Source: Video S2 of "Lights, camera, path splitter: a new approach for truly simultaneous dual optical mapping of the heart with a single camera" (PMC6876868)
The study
The authors build an optical mapping system in which one excitation light, an image splitter and one sCMOS camera record membrane voltage (dye RH237) and intracellular calcium (dye Rhod2) from whole, isolated, perfused rat and pig hearts, and test how it performs.

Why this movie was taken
It is the calcium half of a paired recording; Video S1 is the voltage half, taken at the same time. An excised adult rat heart, perfused and given blebbistatin to reduce motion, is electrically paced on the ventricle every 250 ms. Single panel: the epicardial surface in grey with a colour overlay for the Rhod2 calcium signal; the colour scale is not explained. Images were box blurred (15 × 15 kernel). The heart is about 2.5 cm from base to apex. The system typically ran at 814 frames per second, but this movie's frame interval and playback speed are not stated, and no clock or scale bar is visible in the frames supplied.

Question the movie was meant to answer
Where and when does the calcium signal change across the heart surface during paced beats, and how does this compare with the voltage recording?

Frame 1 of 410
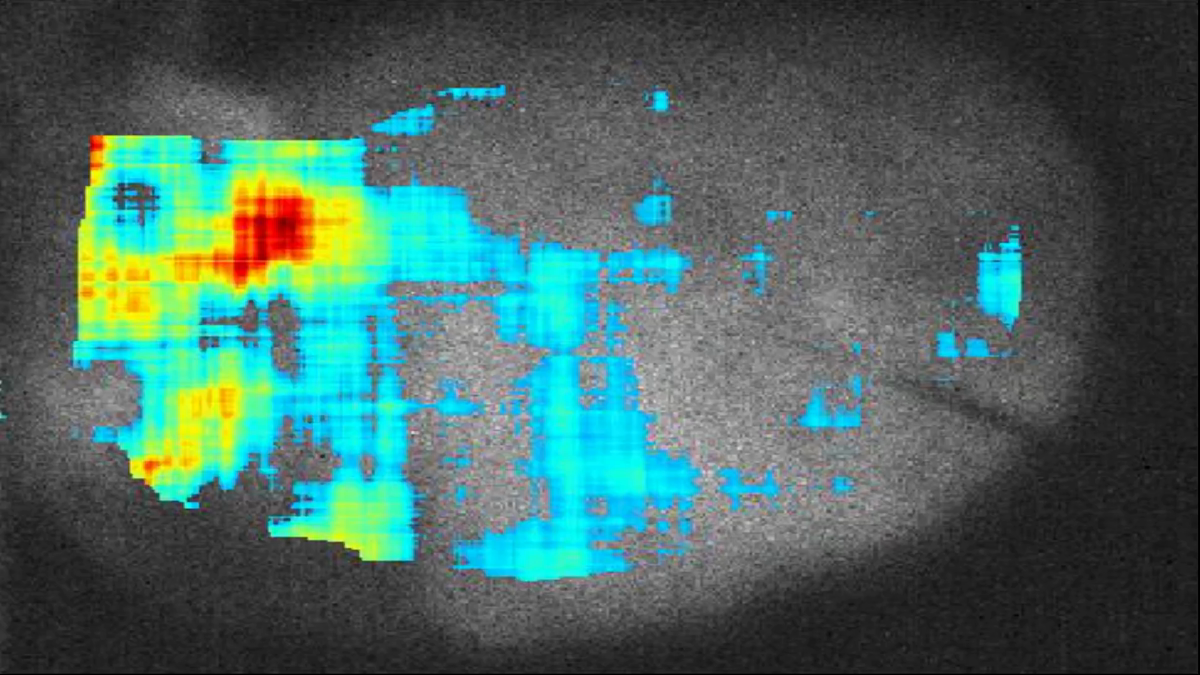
This is a whole rat heart, kept alive by perfusion and loaded with Rhod2, which fluoresces more strongly when cytosolic calcium rises. Gap junctions couple the ventricular myocytes, so a paced stimulus spreads from cell to cell as an action potential. In each cell, depolarization opens L-type calcium channels, and the small influx triggers a larger release from the sarcoplasmic reticulum through ryanodine receptors. SERCA, helped by sodium-calcium exchange, then clears the calcium before the next beat. Blebbistatin blocks myosin, so this cycle can run with little contraction. Pacing every 250 ms (240 beats per minute) tests where and when calcium rises and falls, for comparison with the simultaneous voltage map.

Most of the ventricular surface now appears to be between transients: its middle and the tapering end, probably the apex, carry only scattered low signal. The strongest Rhod2 signal sits in patches at the opposite end, probably the base and atrial region, with a weaker band reaching into the adjacent ventricle. That could be atrial calcium out of step with the ventricles, calcium still being cleared, or residual motion and noise; the blur makes the patch edges unreliable as wavefronts. One frame cannot show whether calcium is rising or falling.

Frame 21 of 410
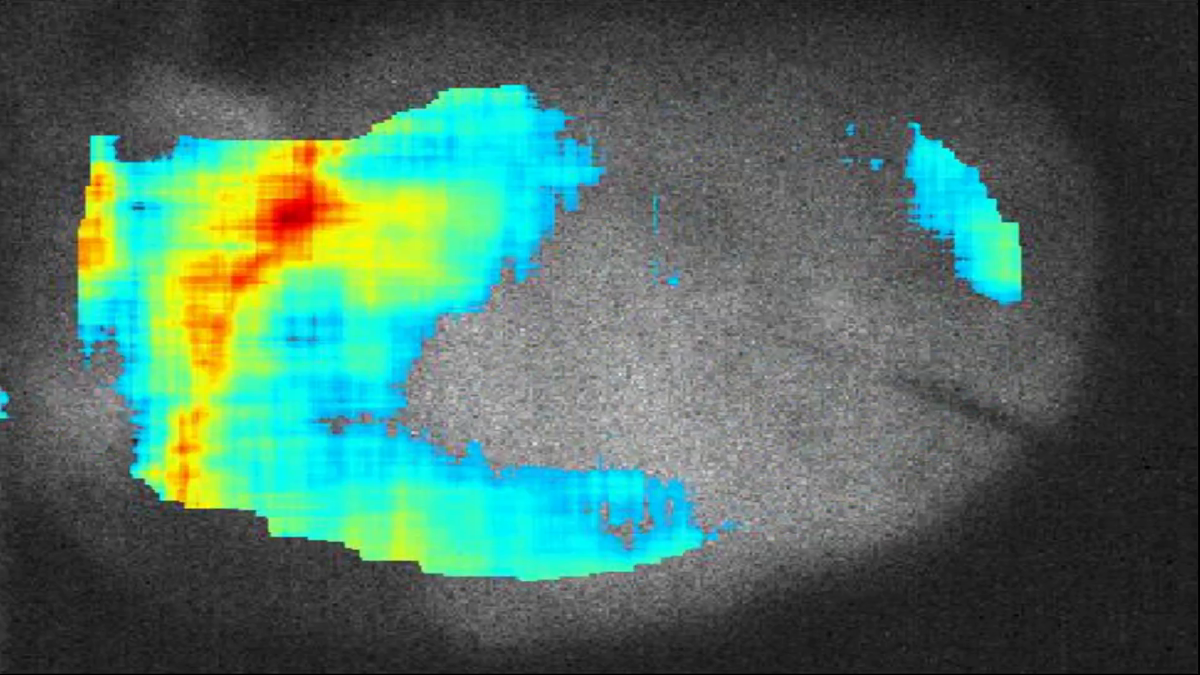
The ventricle has fired one paced calcium transient and is now recovering. The scattered ventricular signal of the opening frame vanished by the next one, too fast for calcium clearance, so it was probably noise or filtering rather than calcium left from an earlier beat. Rhod2 signal then appeared in a tiny focus at the centre of the ventricle, close to the tip of a straight, tapering dark line that enters from the apex and is probably the pacing electrode. It covered nearly the whole ventricle within about three frames. Such a rapid spread fits gap-junction conduction triggering local sarcoplasmic reticulum release in cell after cell, rather than calcium diffusing across the tissue.

The fall is slower than the rise, as expected when SERCA and sodium-calcium exchange must pump calcium out of the cytosol. At the height of the beat, signal was already lower around the starting region, and the mid-ventricle is now below display threshold while basal ventricle and an apical edge retain signal. Cells activated first probably recover first, though regional clearance could differ. The extreme base was low when the ventricle peaked, consistent with out-of-step atria, but motion or frame-by-frame colour scaling could contribute.

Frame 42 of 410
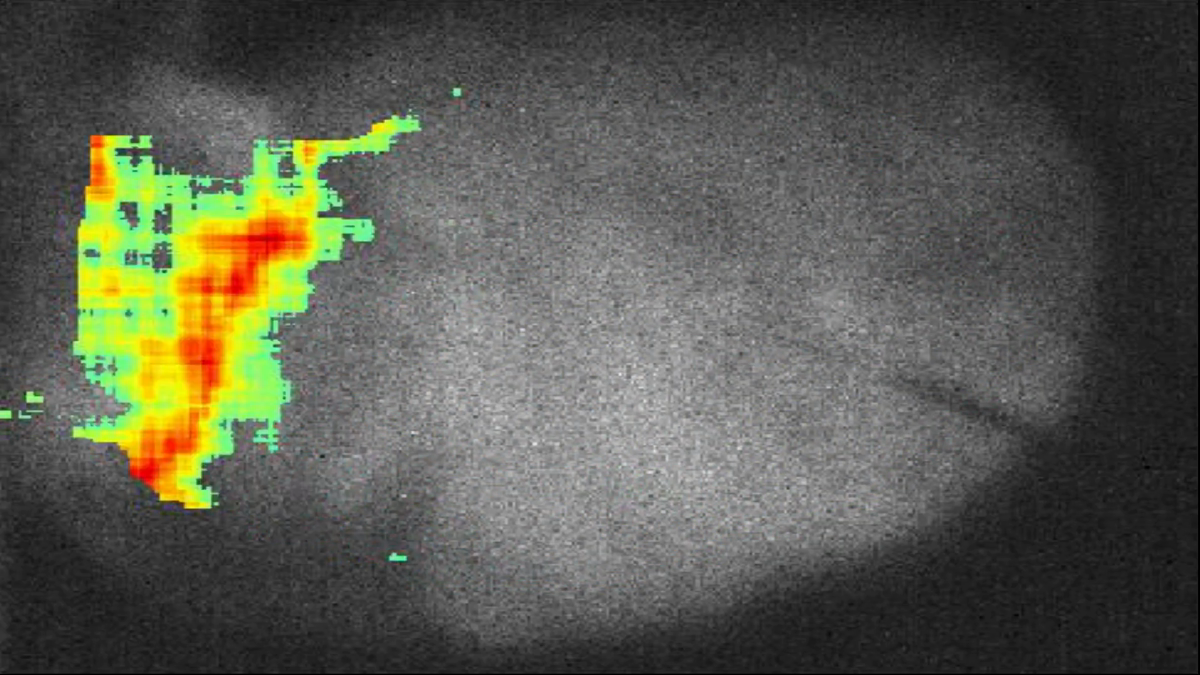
The ventricle is resting in diastole after its paced calcium transient, with SERCA probably having refilled most of the sarcoplasmic reticulum. The apical edge and the lateral and basal ventricle lost their remaining Rhod2 signal early in the interval, and most of the ventricular surface then stayed below threshold, with no new activation focus yet. A blank display shows only that signal is below the cut-off, but in other paced rat hearts the calcium transient is about 90% over within roughly 100 ms (PMC13608525), so near-resting calcium is likely this late in the cycle.

While the ventricle was still recovering, the extreme base briefly brightened, then weakened. This strengthens the case for a separate, later atrial transient, perhaps excited backwards through the atrioventricular node or by the sinus node, although basal motion could mimic it.

A narrow strip, probably near the atrioventricular groove, outlasts this rise and fluctuates without travelling. Calcium held high through diastole is an unlikely cause; small movements at a tissue boundary, or rescaling of weak signal, fit better. This weakens my earlier reading of the basal signal as slow ventricular clearance.

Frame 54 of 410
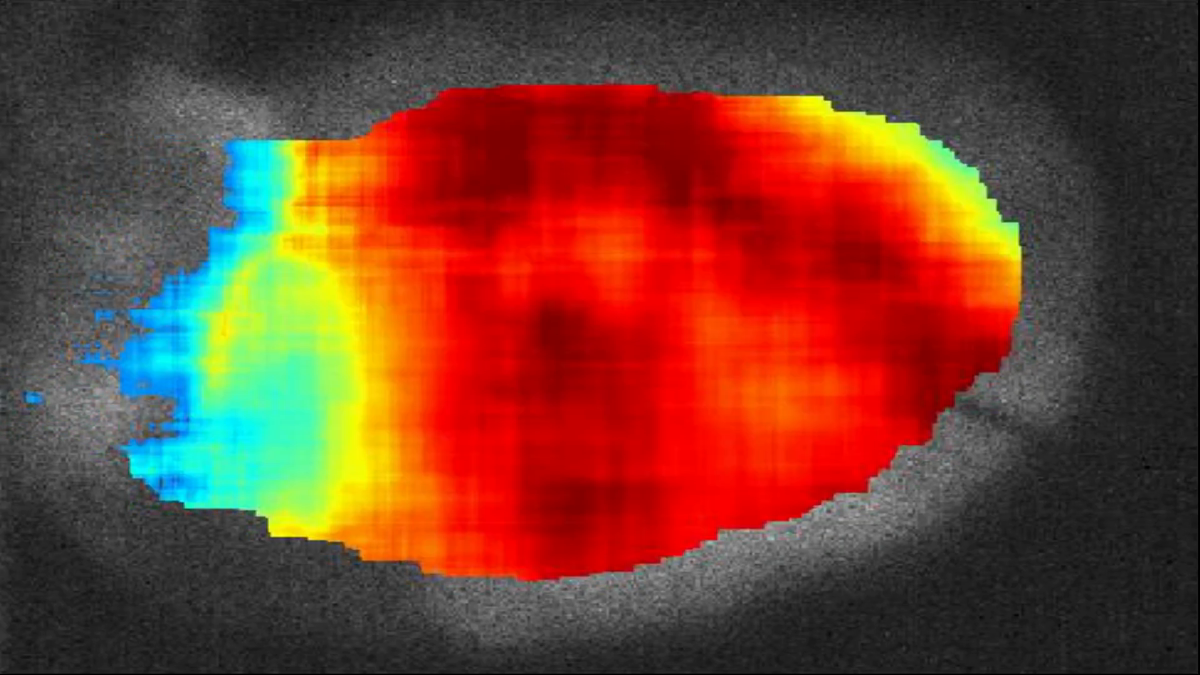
The ventricle has fired its next paced transient, ending diastole. The ventricular wall stayed quiet until Rhod2 signal rose in one compact patch around the centre of the ventricle, then almost at once across nearly the whole ventricle. A repeat start from a discrete focus near the probable electrode tip fits capture of the paced stimulus, with the action potential spreading through gap junctions and each myocyte releasing its own sarcoplasmic reticulum calcium. In other work, rat left ventricle conducts at about 0.6 m/s along the fibres and 0.3 m/s across them (PMC4773605), enough to cross this heart in tens of milliseconds.

The starting region is already slightly below its surroundings, perhaps because it activated first and its calcium is already declining, though dye loading could differ. The apical flank and basal ventricle are lower, through later activation or weaker signal at the curved edge.

The basal strip, at the top of the scale during diastole, now ranks low. This supports frame-by-frame rescaling of weak signal, rather than sustained high calcium, so colours cannot be compared between frames.

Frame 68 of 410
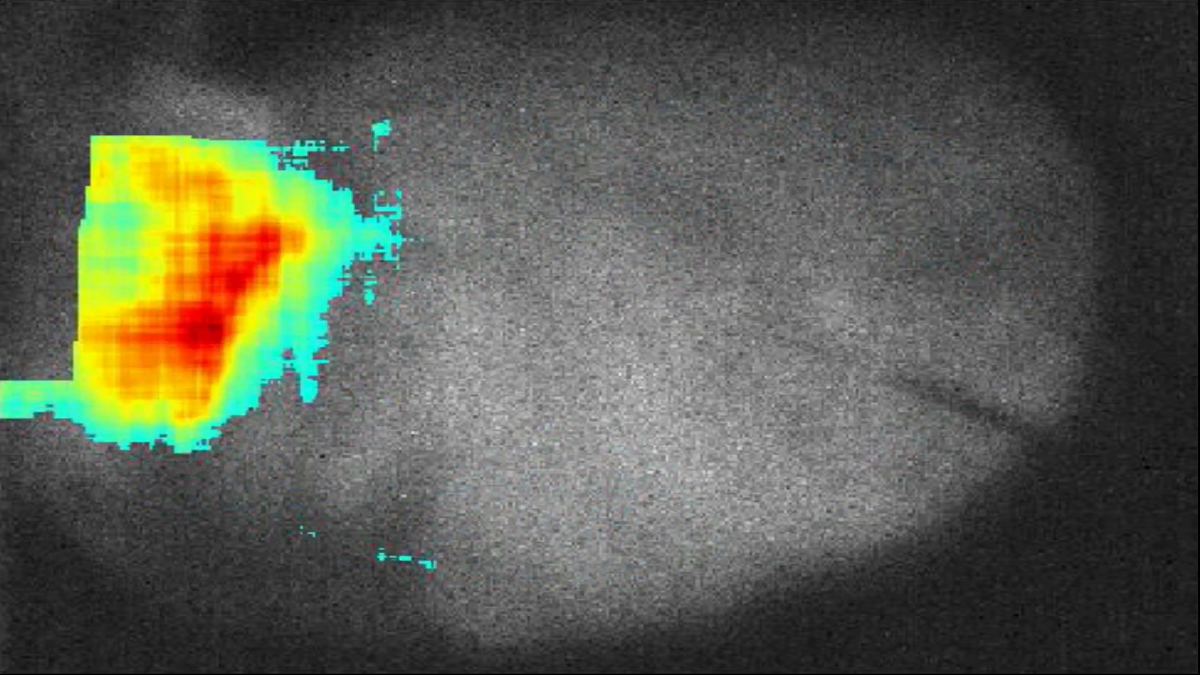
The ventricle is clearing its calcium in roughly the order it was activated, and the atria then fire a transient of their own. The basal ventricle and apical edge ranked low at the peak but soon exceeded the mid-ventricle, which dropped below threshold first. This within-frame reversal supports later activation there, rather than only weaker edge signal, though slower SERCA uptake could add to it.

As the ventricular margins fade, Rhod2 signal rises at the extreme base, first on one side and then across the rest, and now begins to shrink. This directional spread, seen again after a paced beat, favours a conducted atrial transient over motion. Basal ventricle and atria take turns being high across the same sharp oblique border, probably the atrioventricular groove, where fibrous tissue insulates the chambers. Retrograde conduction through the atrioventricular node would explain the delay, but a sinus beat at a similar rate is not excluded. The rest of the ventricle is back in diastole.

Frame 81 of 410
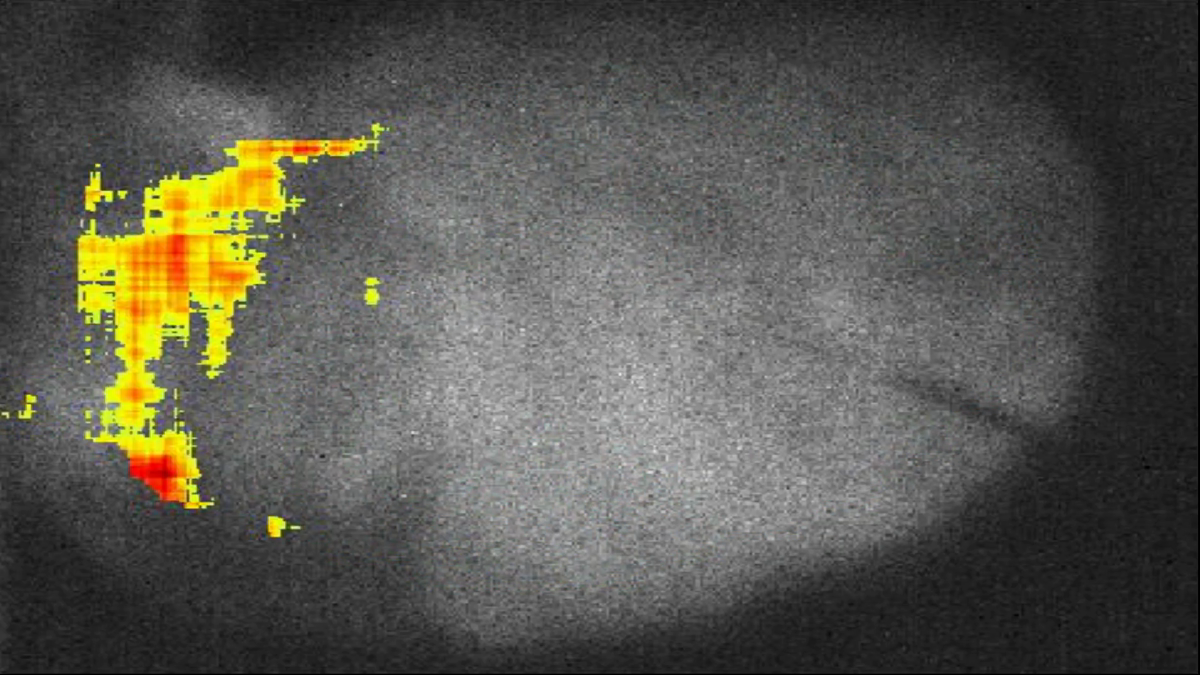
The ventricle remains in diastole, with its myocytes probably back at resting calcium and preparing for the next stimulus. No Rhod2 focus appears across the ventricular wall beyond stray specks, so there is no sign of an extra beat or large spontaneous release. In other work, ryanodine receptors and L-type channels recover from their refractory and inactivated states during this pause, while SERCA finishes reloading the sarcoplasmic reticulum. Rat action potentials are short, so the membrane has probably repolarized too, which the voltage recording could check.

The atrial transient is probably ending, as the basal signal breaks into a narrow, patchy strip. It briefly widens again, but with no lasting rise or directed spread, so I would not call that a second atrial beat. Small movements or rescaled weak signal fit better. Broad basal coverage alone is therefore weak evidence of atrial activation; my earlier reading rests on the ordered spread and its repeated timing after paced beats.

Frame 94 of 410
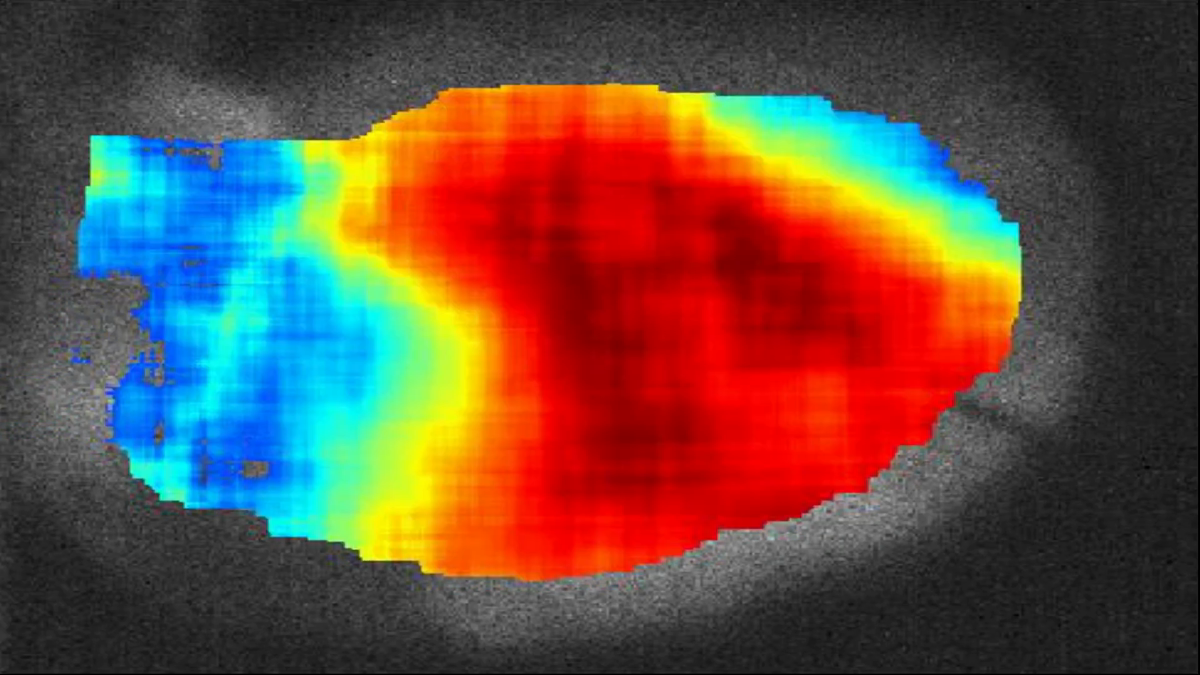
The ventricle fires again, releasing its sarcoplasmic reticulum calcium about 40 frames after the last comparable stage. If each stimulus captures, that is roughly 6 ms per frame. The Rhod2 signal starts in the same region at the centre of the ventricle and covers most of it two frames later, probably in 12 to 15 ms. That speed suits electrical conduction; in other work, calcium waves passed on by diffusion inside rat myocytes travel only about 0.1 mm per second (PMC9842683), thousands of times too slow.

The early patch is an oblique oval. Action potentials travel faster along myocytes than across them, because gap junctions cluster at cell ends, so the long axis may follow the local fibres, though two-dimensional blur and thresholding limit this reading.

Basal ventricle and one apical flank again lag in rank, so the activation pattern repeats, although edge signal may also be weaker. The atrial region only flickered beforehand, without ordered spread, supporting a ventricular origin for this beat.

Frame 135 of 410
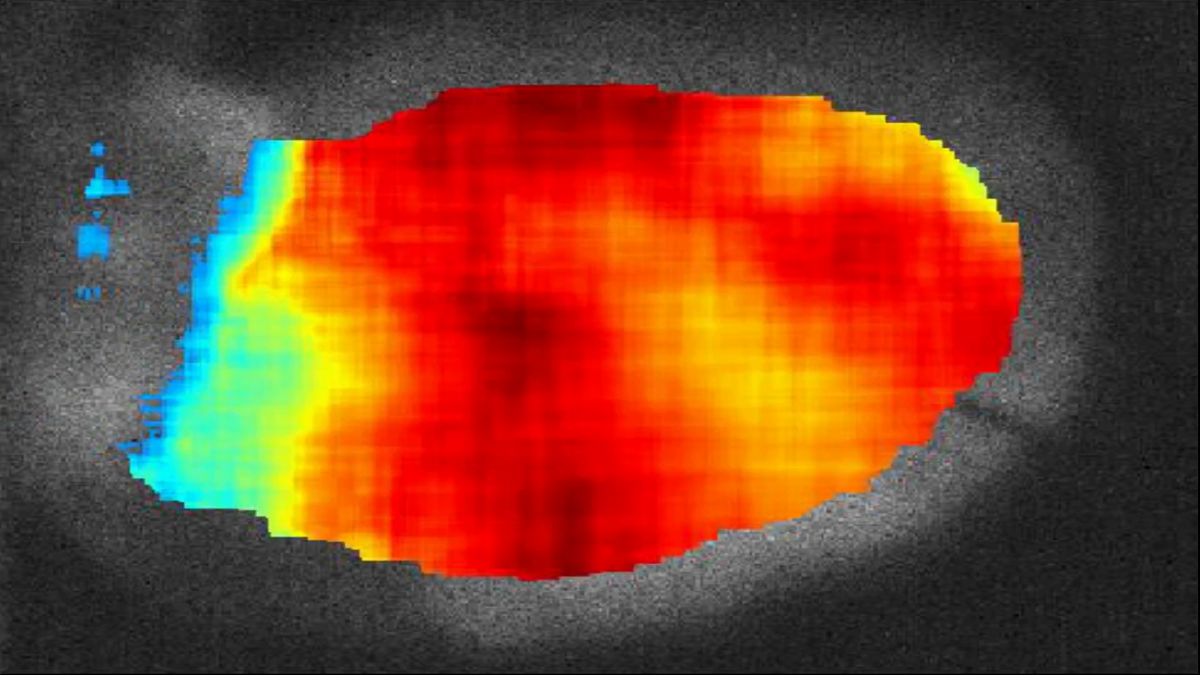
The ventricle clears one calcium transient, the atria fire after it, and the next paced beat arrives about 41 frames after the last, so capture continues with no skipped beat.

As ventricular signal drops below threshold, the last to fade is basal muscle beside the atrioventricular groove, which was also late to rise. Rhod2 signal then fills the atria and breaks up into weak patches. The lowest displayed rank falls during the atrial rise and climbs again in diastole, as if the atrial maximum really rose. It also fell while the ventricle was recovering, however, so the cut-off is probably not one fixed level and this is weak evidence against rescaling. Atrial firing at a similar delay after each beat favours retrograde conduction, though a sinus rhythm at nearly the same rate could mimic it.

In the new beat, calcium is high in most of the ventricle, including the apical flank, while a patch near the starting region already ranks lower, probably because it began recovering first. The atria stay mostly silent beyond the groove, as expected from fibrous insulation. The difference from the previous beat is probably a slightly later phase, not altered conduction.

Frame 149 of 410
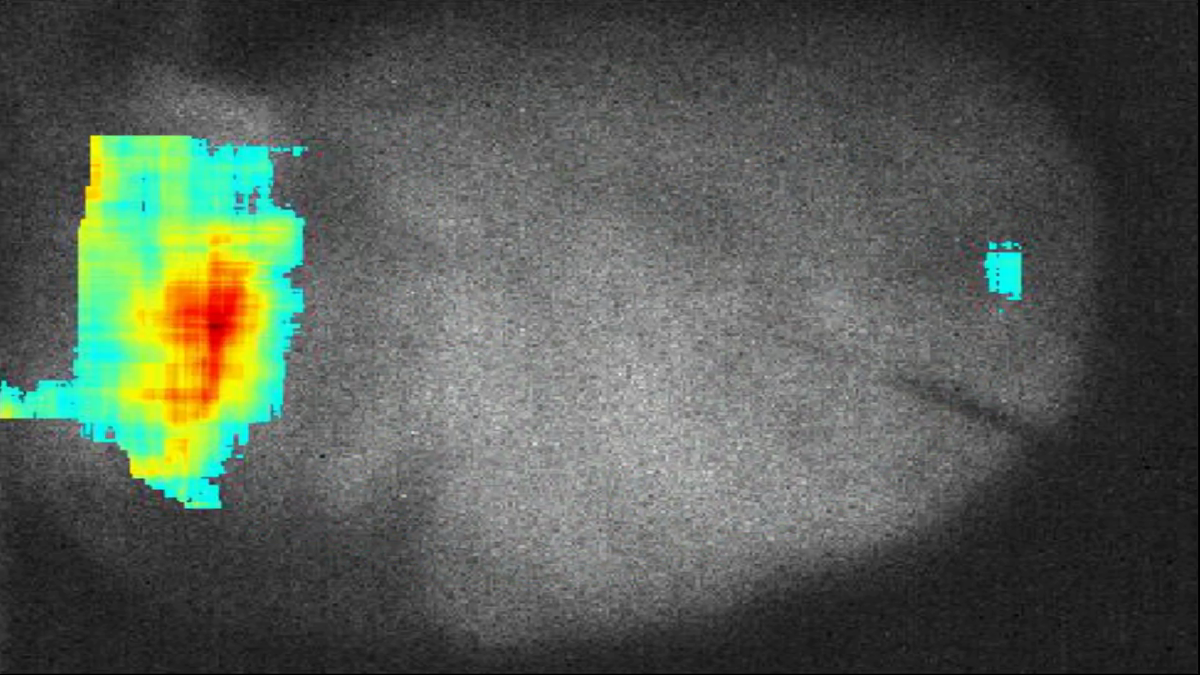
The ventricle passes the top of its transient and the atria follow with theirs. The mid-ventricle falls first, while basal muscle beside the atrioventricular groove and a small apical area become the highest-ranking regions, as expected of late-activated tissue. Rhod2 signal then rises in the atria on one side, its peak moves toward the other within about three frames, and it now fades to a core near the groove. This repeat of the ordered spread supports a conducted atrial beat.

On the earlier estimate of 6 ms per frame, the atria trail the ventricle by about 65 ms, plausible for retrograde nodal conduction, though a sinus beat remains possible.

On the same clock, most ventricle drops below threshold within 30 to 40 ms. In other paced rat hearts the calcium transient takes about 100 ms to recover by 90% (PMC13608525). The display therefore shows only part of each transient, through its cut-off, a filter that emphasises change, or both, so a blank ventricle is not proof of resting calcium.

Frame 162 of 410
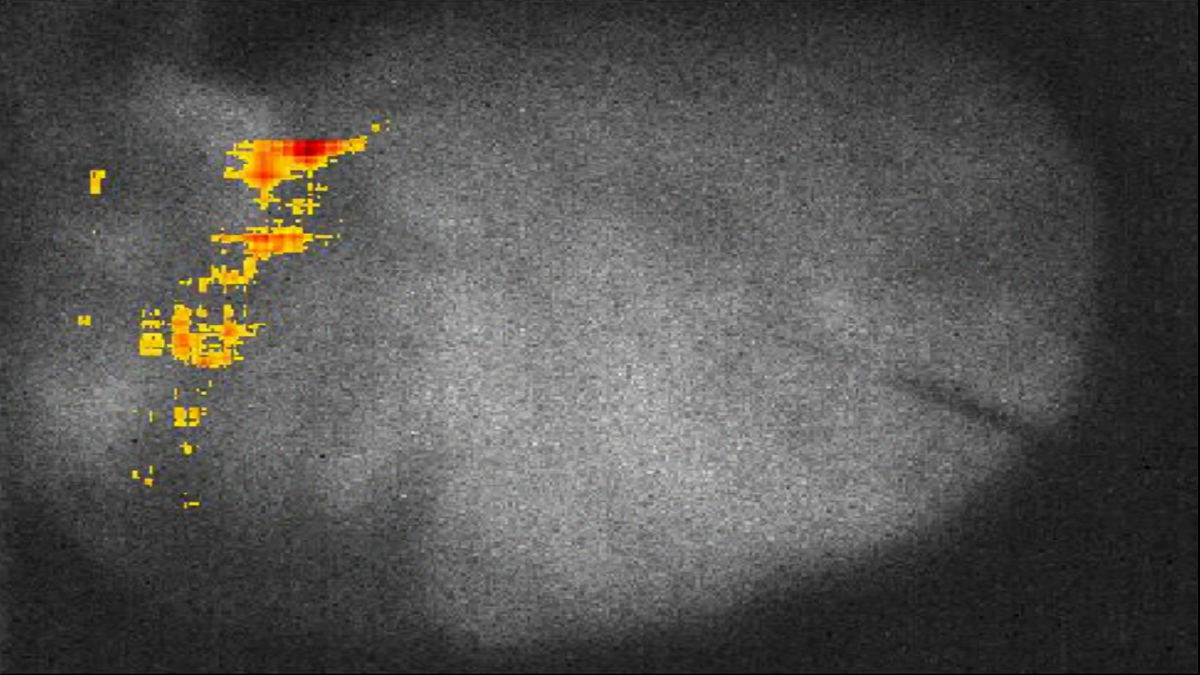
The atria come down from their transient and the whole heart enters the pause before the next stimulus. Atrial myocytes are probably returning calcium to the sarcoplasmic reticulum through SERCA and expelling some by sodium-calcium exchange. The broad atrial Rhod2 signal loses its low ranks within about two frames, then thins unevenly to fragments near the atrioventricular groove. If the cut-off is fixed, the rising lowest rank means the maximum is falling toward threshold.

That first drop takes only about 12 ms on the earlier estimate, quick for calcium removal alone, so residual atrial movement may have sharpened it. The outer atrial edge and groove then flicker without ordered spread, arguing against a second atrial beat and fitting noise or motion at tissue borders.

The last apical signal disappears early, and no ventricular focus follows. Ventricular calcium may still be declining below the cut-off; the next paced beat is due in roughly a dozen frames.

